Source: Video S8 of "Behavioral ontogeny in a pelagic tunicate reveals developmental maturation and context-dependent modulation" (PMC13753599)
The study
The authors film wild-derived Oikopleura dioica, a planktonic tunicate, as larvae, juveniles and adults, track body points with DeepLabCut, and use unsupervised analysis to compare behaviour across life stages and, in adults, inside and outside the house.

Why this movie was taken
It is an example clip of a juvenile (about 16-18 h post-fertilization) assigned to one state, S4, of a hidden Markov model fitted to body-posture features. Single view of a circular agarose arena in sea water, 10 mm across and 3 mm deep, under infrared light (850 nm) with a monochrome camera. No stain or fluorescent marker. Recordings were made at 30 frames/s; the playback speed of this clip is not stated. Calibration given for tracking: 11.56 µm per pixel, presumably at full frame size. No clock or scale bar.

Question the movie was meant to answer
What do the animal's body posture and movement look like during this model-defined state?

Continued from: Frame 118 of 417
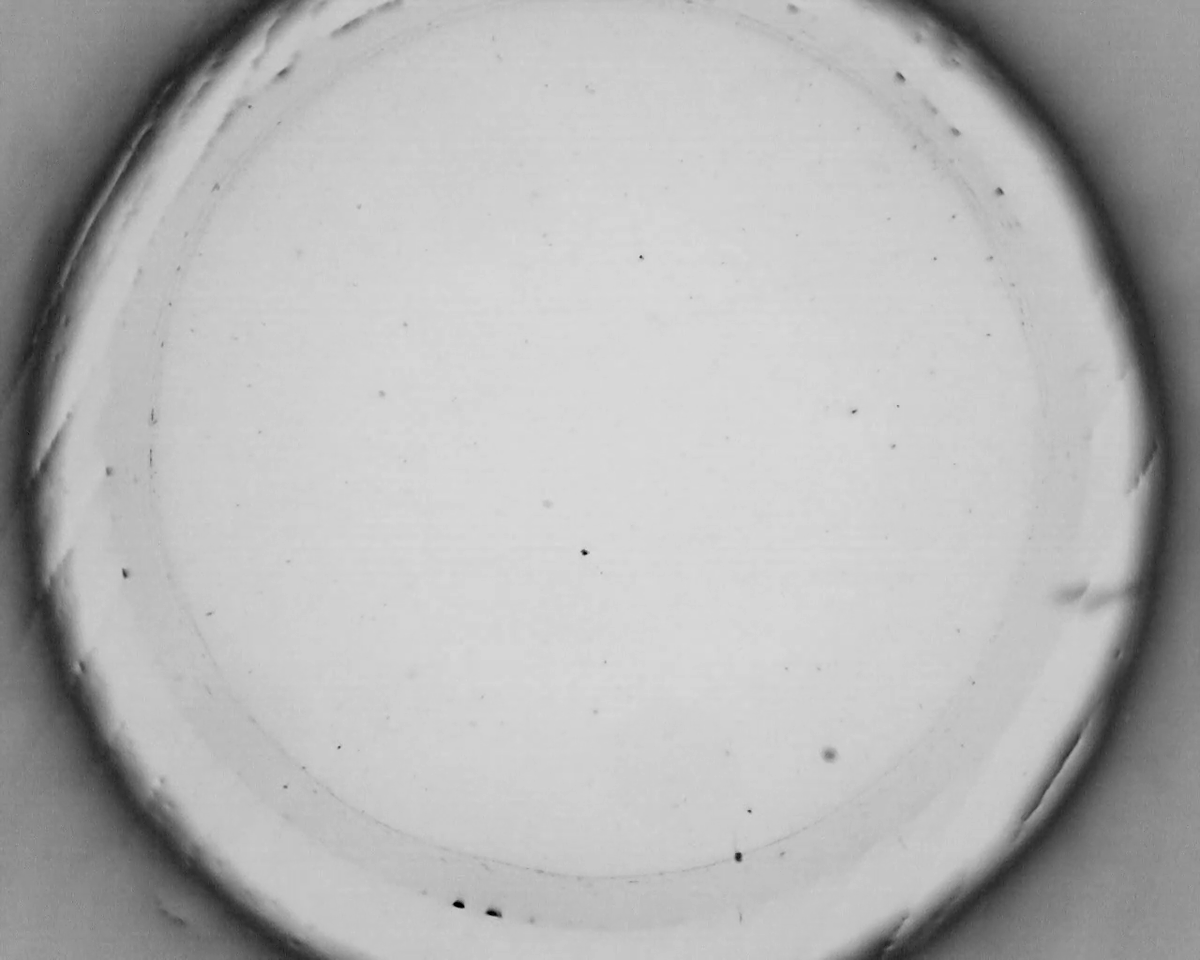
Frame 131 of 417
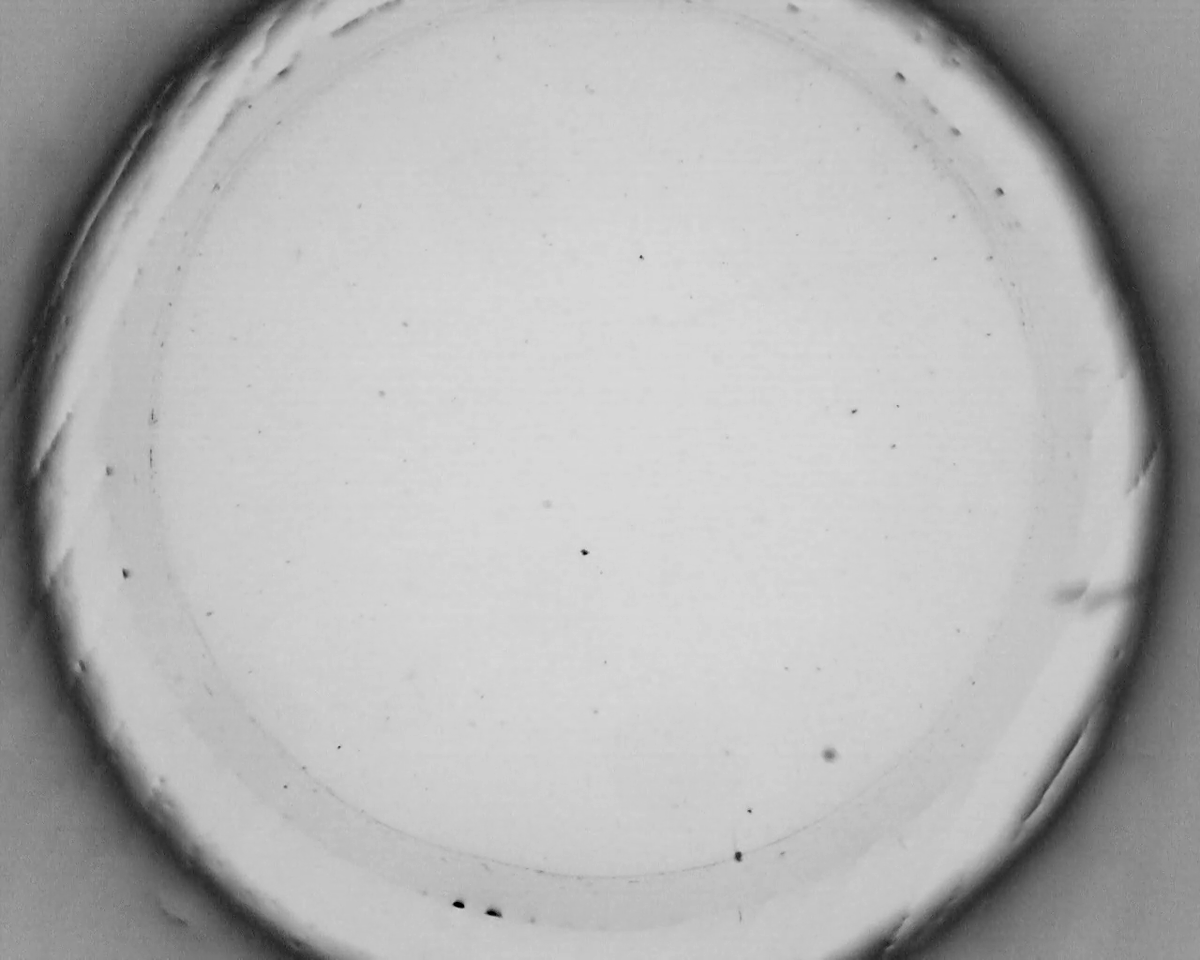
The juvenile stays paused, now for about 3.5 s if playback matches recording speed. Its trunk keeps its heading near the margin, and the faint tail still extends behind it with no resolved beat, bend or fold. Output from the caudal motor circuit to the tail muscle bands is probably still too low for thrust or steering.

The slow slide continues, by about 5 µm toward the tail side, and the fixed specks do not follow. The trunk keeps becoming paler at its centre. This adds weight to a slow change of orientation, since light crosses less tissue as the long axis swings away from the line of sight; a shift in focus as the animal sinks could contribute. The interval therefore shows a pause without strokes in a body that is still moving and probably tipping passively.

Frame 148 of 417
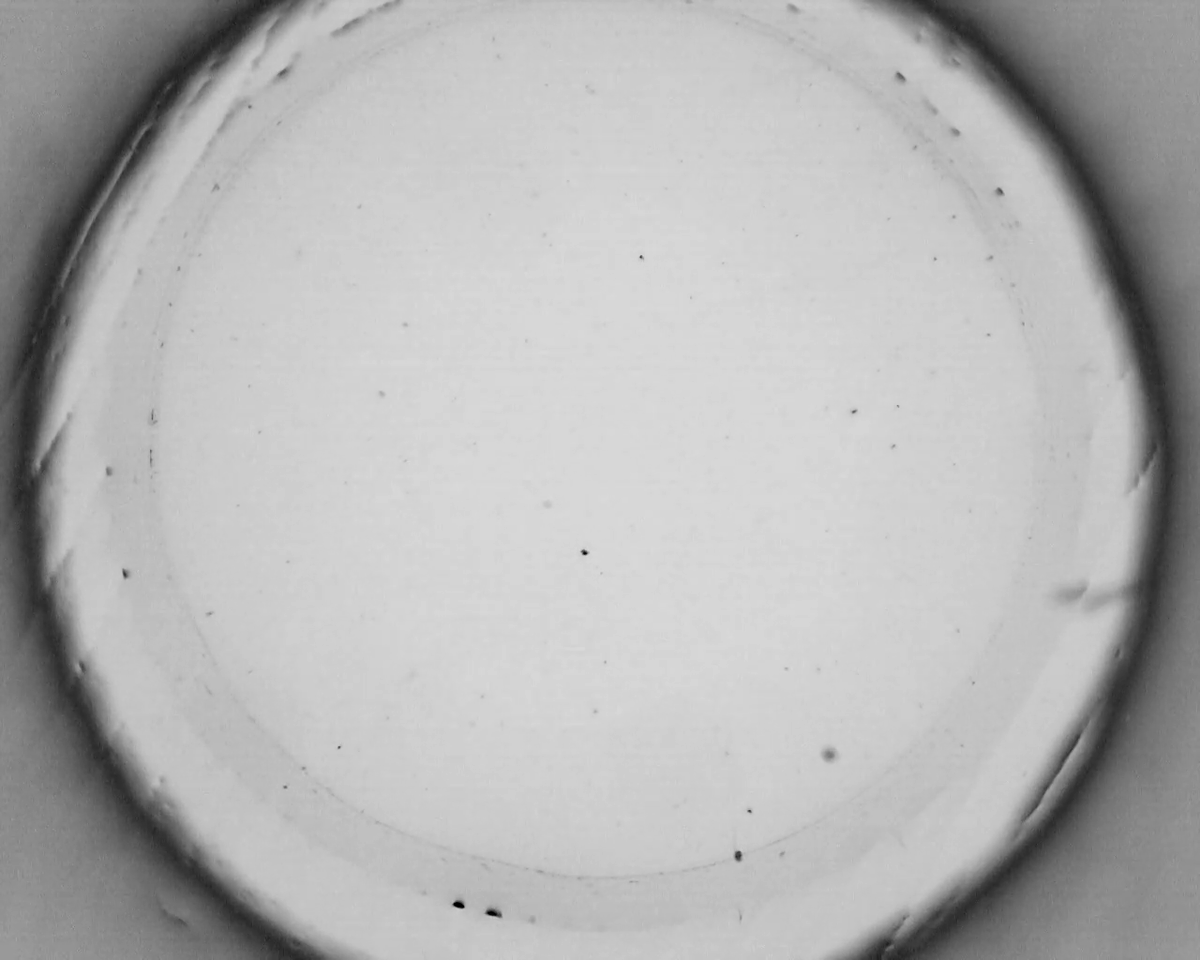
The juvenile stays paused, now for about 4.1 s if playback matches recording speed. The trunk keeps its heading near the margin, and the faint tail still extends straight behind it with no resolved beat, bend or fold. The caudal circuit has therefore probably produced no effective swimming or steering output across this interval.

The trunk slides another 6-7 µm toward the tail side, so it has now crept nearly 50 µm since the stop, about half its own width. Slow sinking at a tilt or a weak current could carry it. The trunk also looks more mottled inside and a little longer and narrower, as it has progressively over the last second, whereas nearby specks keep their contrast. The change probably comes from slow tipping toward side view, which would let more light through the pharynx and gut spaces; individual organs cannot be identified.

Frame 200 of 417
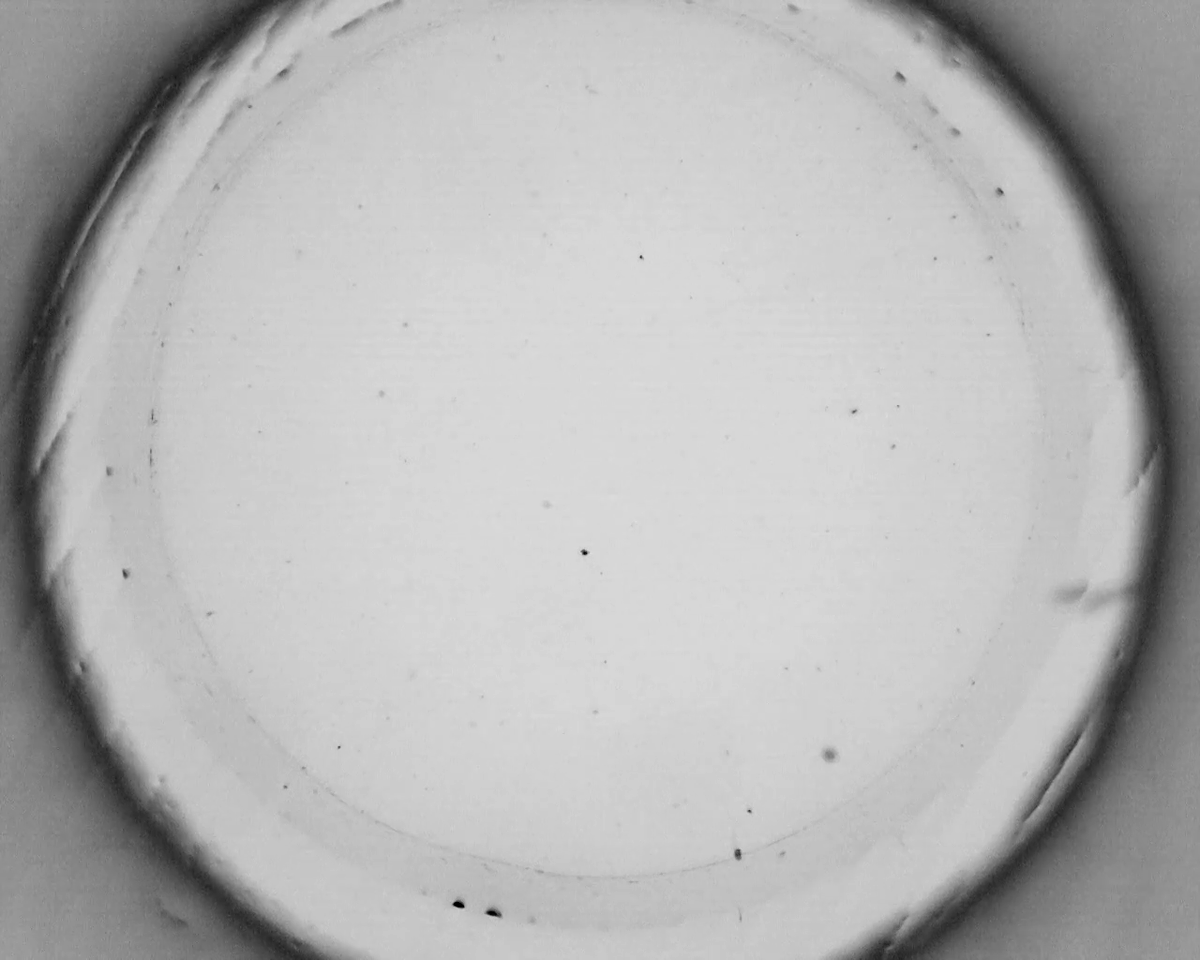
The juvenile stays paused, now for about 5.8 s if playback matches recording speed, but it keeps sliding slowly backward. Its trunk sits roughly 20 µm nearer the tail side than at the start of this interval, while the closest sharp speck holds its place. The pace, about 11 µm/s, matches the creep since the stop, so a firm hold on the agarose is unlikely.

The movement is over a hundred times slower than the opening swim and gives no sign of renewed tail thrust. It is probably passive: slow sinking with a tilt, or a weak current. The still specks cannot exclude a current, since they may be stuck to the agarose. The trunk is now clearly longer and narrower and paler inside, and the faint tail can be followed farther from it. Both changes fit a body slowly tipping from a partly end-on view toward side view, so that trunk and tail are less foreshortened. Caudal motor output probably remains too low for propulsion.

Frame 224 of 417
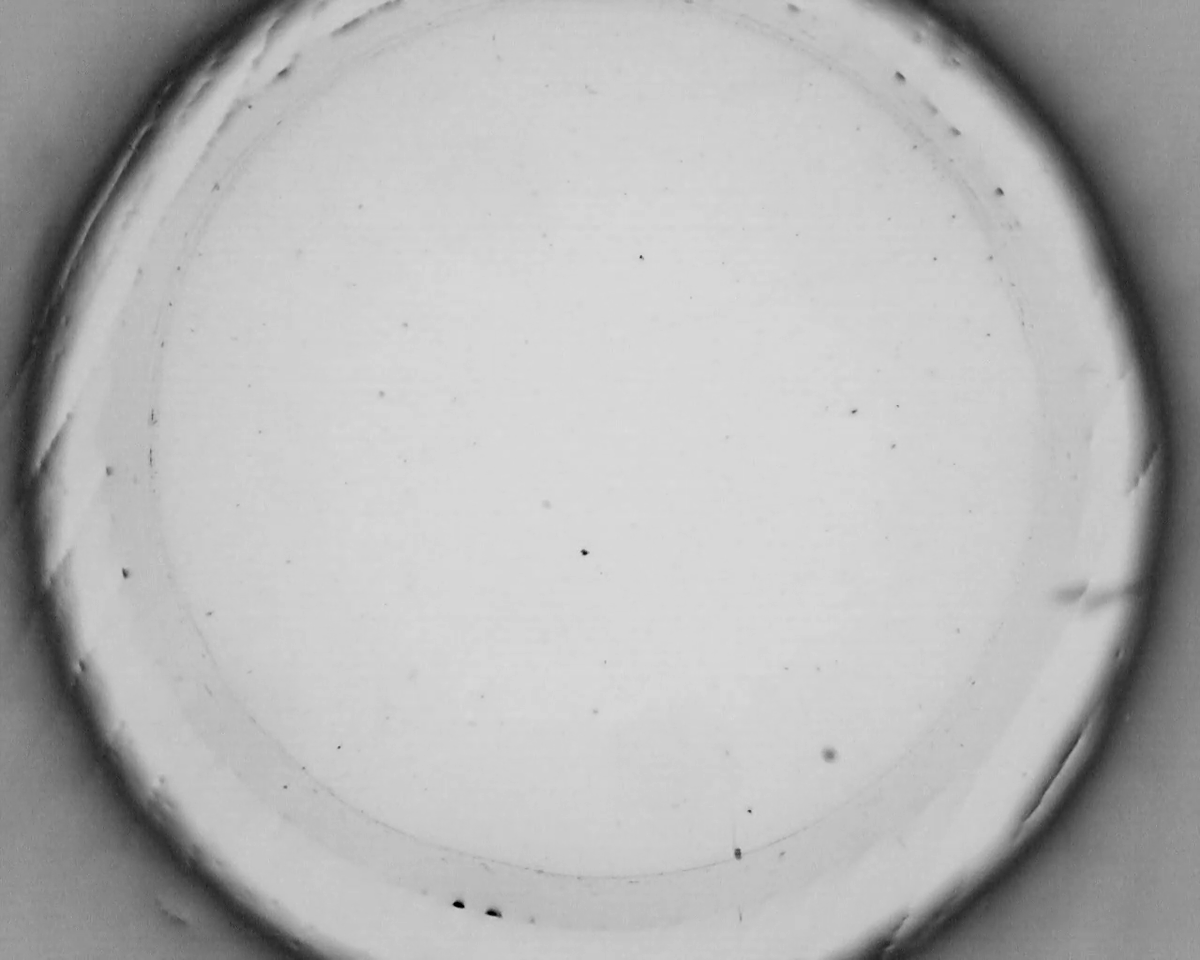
The juvenile stays paused, now for about 6.6 s if playback matches recording speed, with its tail still held out behind the trunk. The tail is visible for roughly two trunk lengths, pointing the same way as before with at most a slight curve. Its farthest visible point is now well beyond where it was soon after the stop, as expected if the body is tipping toward side view. A nearly straight tail behind a non-swimming trunk fits muscle bands that are relaxed or weakly and evenly active, with the notochord's stiffness keeping the shape; no beat is resolved.

The trunk slides about 6 µm more toward the tail side, while the closest specks stay put, continuing the slow passive creep. Nothing suggests that the caudal motor circuit has resumed driving propulsion.

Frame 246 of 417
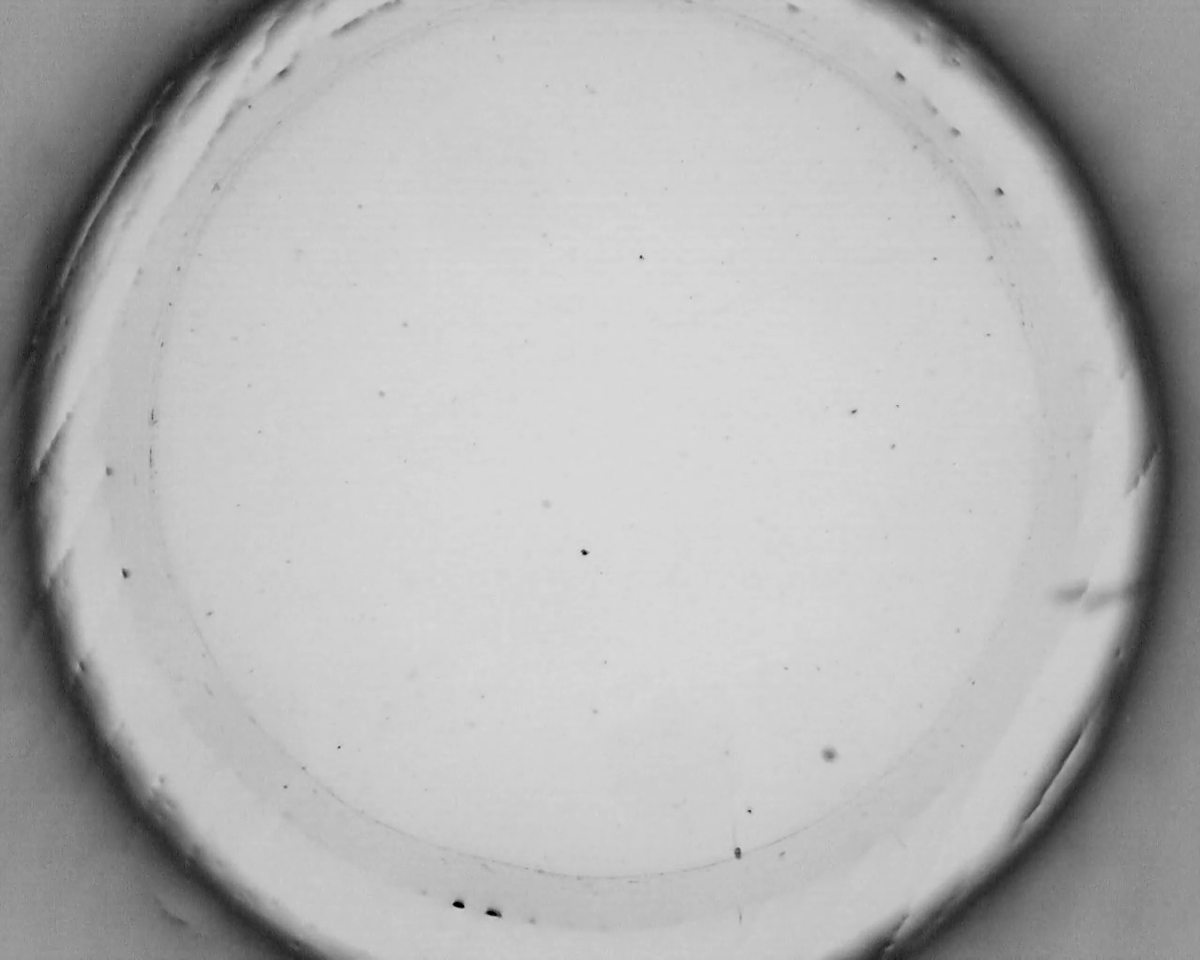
The juvenile stays paused, now for about 7.4 s if playback matches recording speed, with no swimming stroke or turn resolved. The trunk slides about 6 µm nearer the tail side, while the sharp speck beside it holds its place. The creep has now been steady since the stop, at a pace compatible with passive sinking, tilt or a weak current.

The tail still trails behind the trunk, and now bows gently, its middle lying to one side of a straight line from base to tip. The bow is about 10-15 µm, small but consistent from frame to frame, so it is a held shape rather than a stroke. It could come from a small difference in tone between the two muscle bands, from water flexing the elastic notochord as the body creeps, or simply from seeing an already curved tail more from the side. Drive from the caudal motor circuit probably remains below what propulsion needs.

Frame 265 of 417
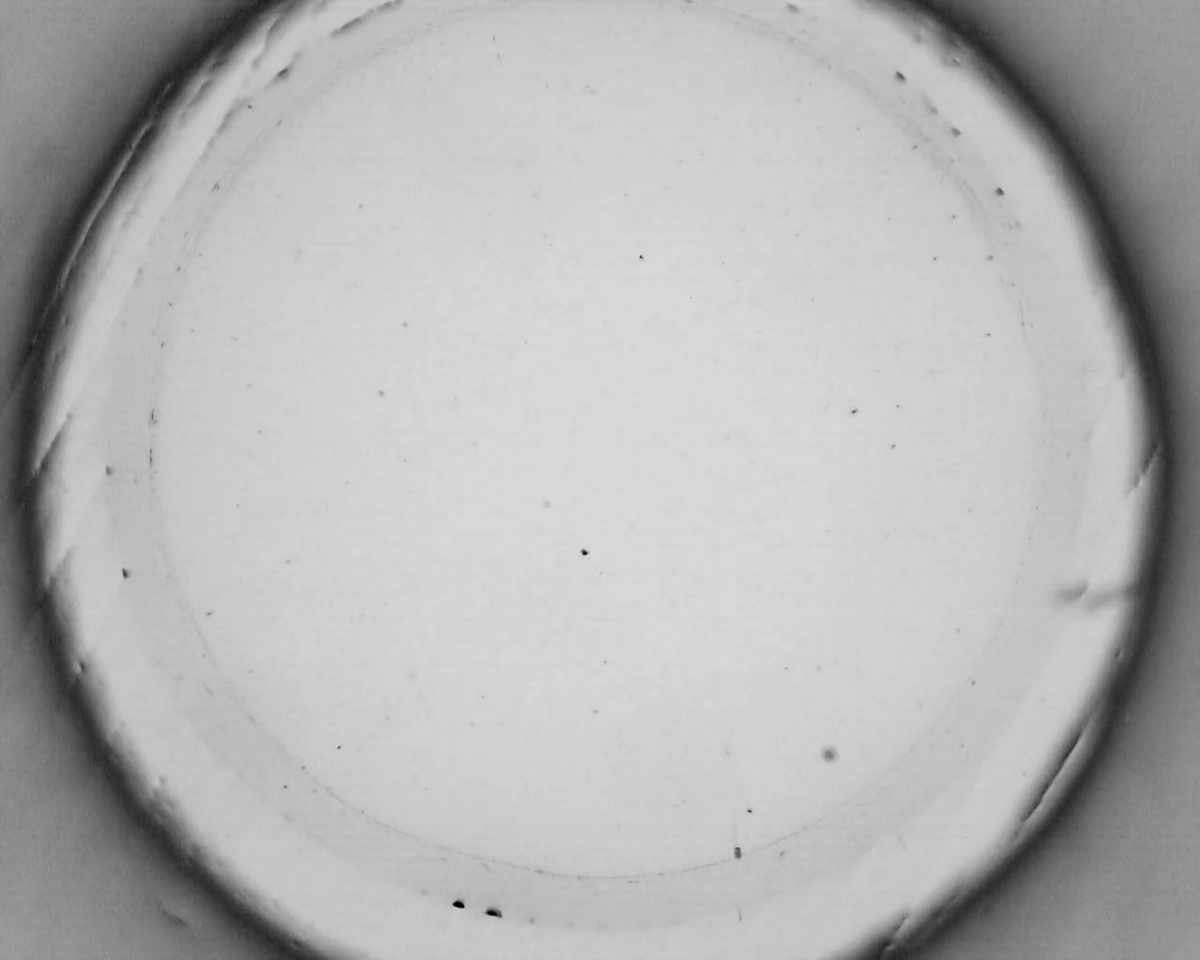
The juvenile stays paused, now for about 8 s if playback matches recording speed, with no swimming stroke, turn or fold resolved. The gentle bow of the tail persists and may have grown slightly, to about 15 µm, with the tail still directed the same way behind the trunk. A curve held this long without reversing is a posture rather than a beat, and still fits quiet or weakly active muscle over an elastic notochord.

The trunk slides about 4 µm more toward the tail side. It now appears about twice as long as wide and paler inside, far from the round, dense body seen just after the stop, which fits a nearly side-on view reached by slow tipping. The caudal motor circuit probably continues to give no effective propulsive drive, and nothing visible suggests that a new swim bout is starting.

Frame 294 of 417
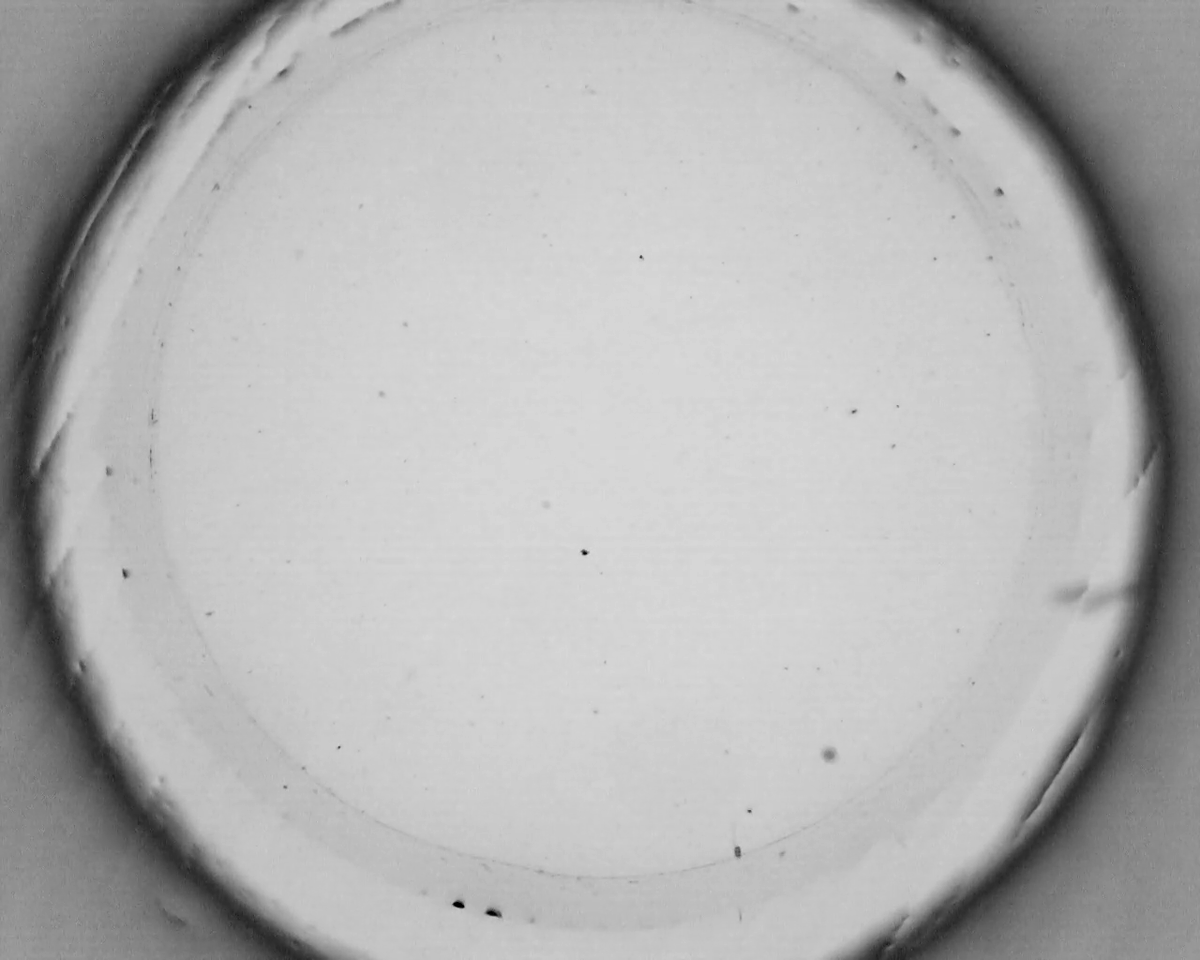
The juvenile stays paused, now for about 9 s if playback matches recording speed, with no swim stroke, turn or fold resolved. Caudal motor output probably remains too low to drive propulsion.

The tail holds the same gentle bow behind the trunk. It could come from the angle of the tail's attachment, the notochord's resting shape or slightly unequal tone in the muscle bands, none of which requires rhythmic beating.

The trunk slides about 9 µm nearer the tail side over this second, while the adjacent sharp speck holds its place, so the slow passive creep continues. The trunk's elongated, pale-centred outline changes little, suggesting that most of the tipping toward side view has already happened.

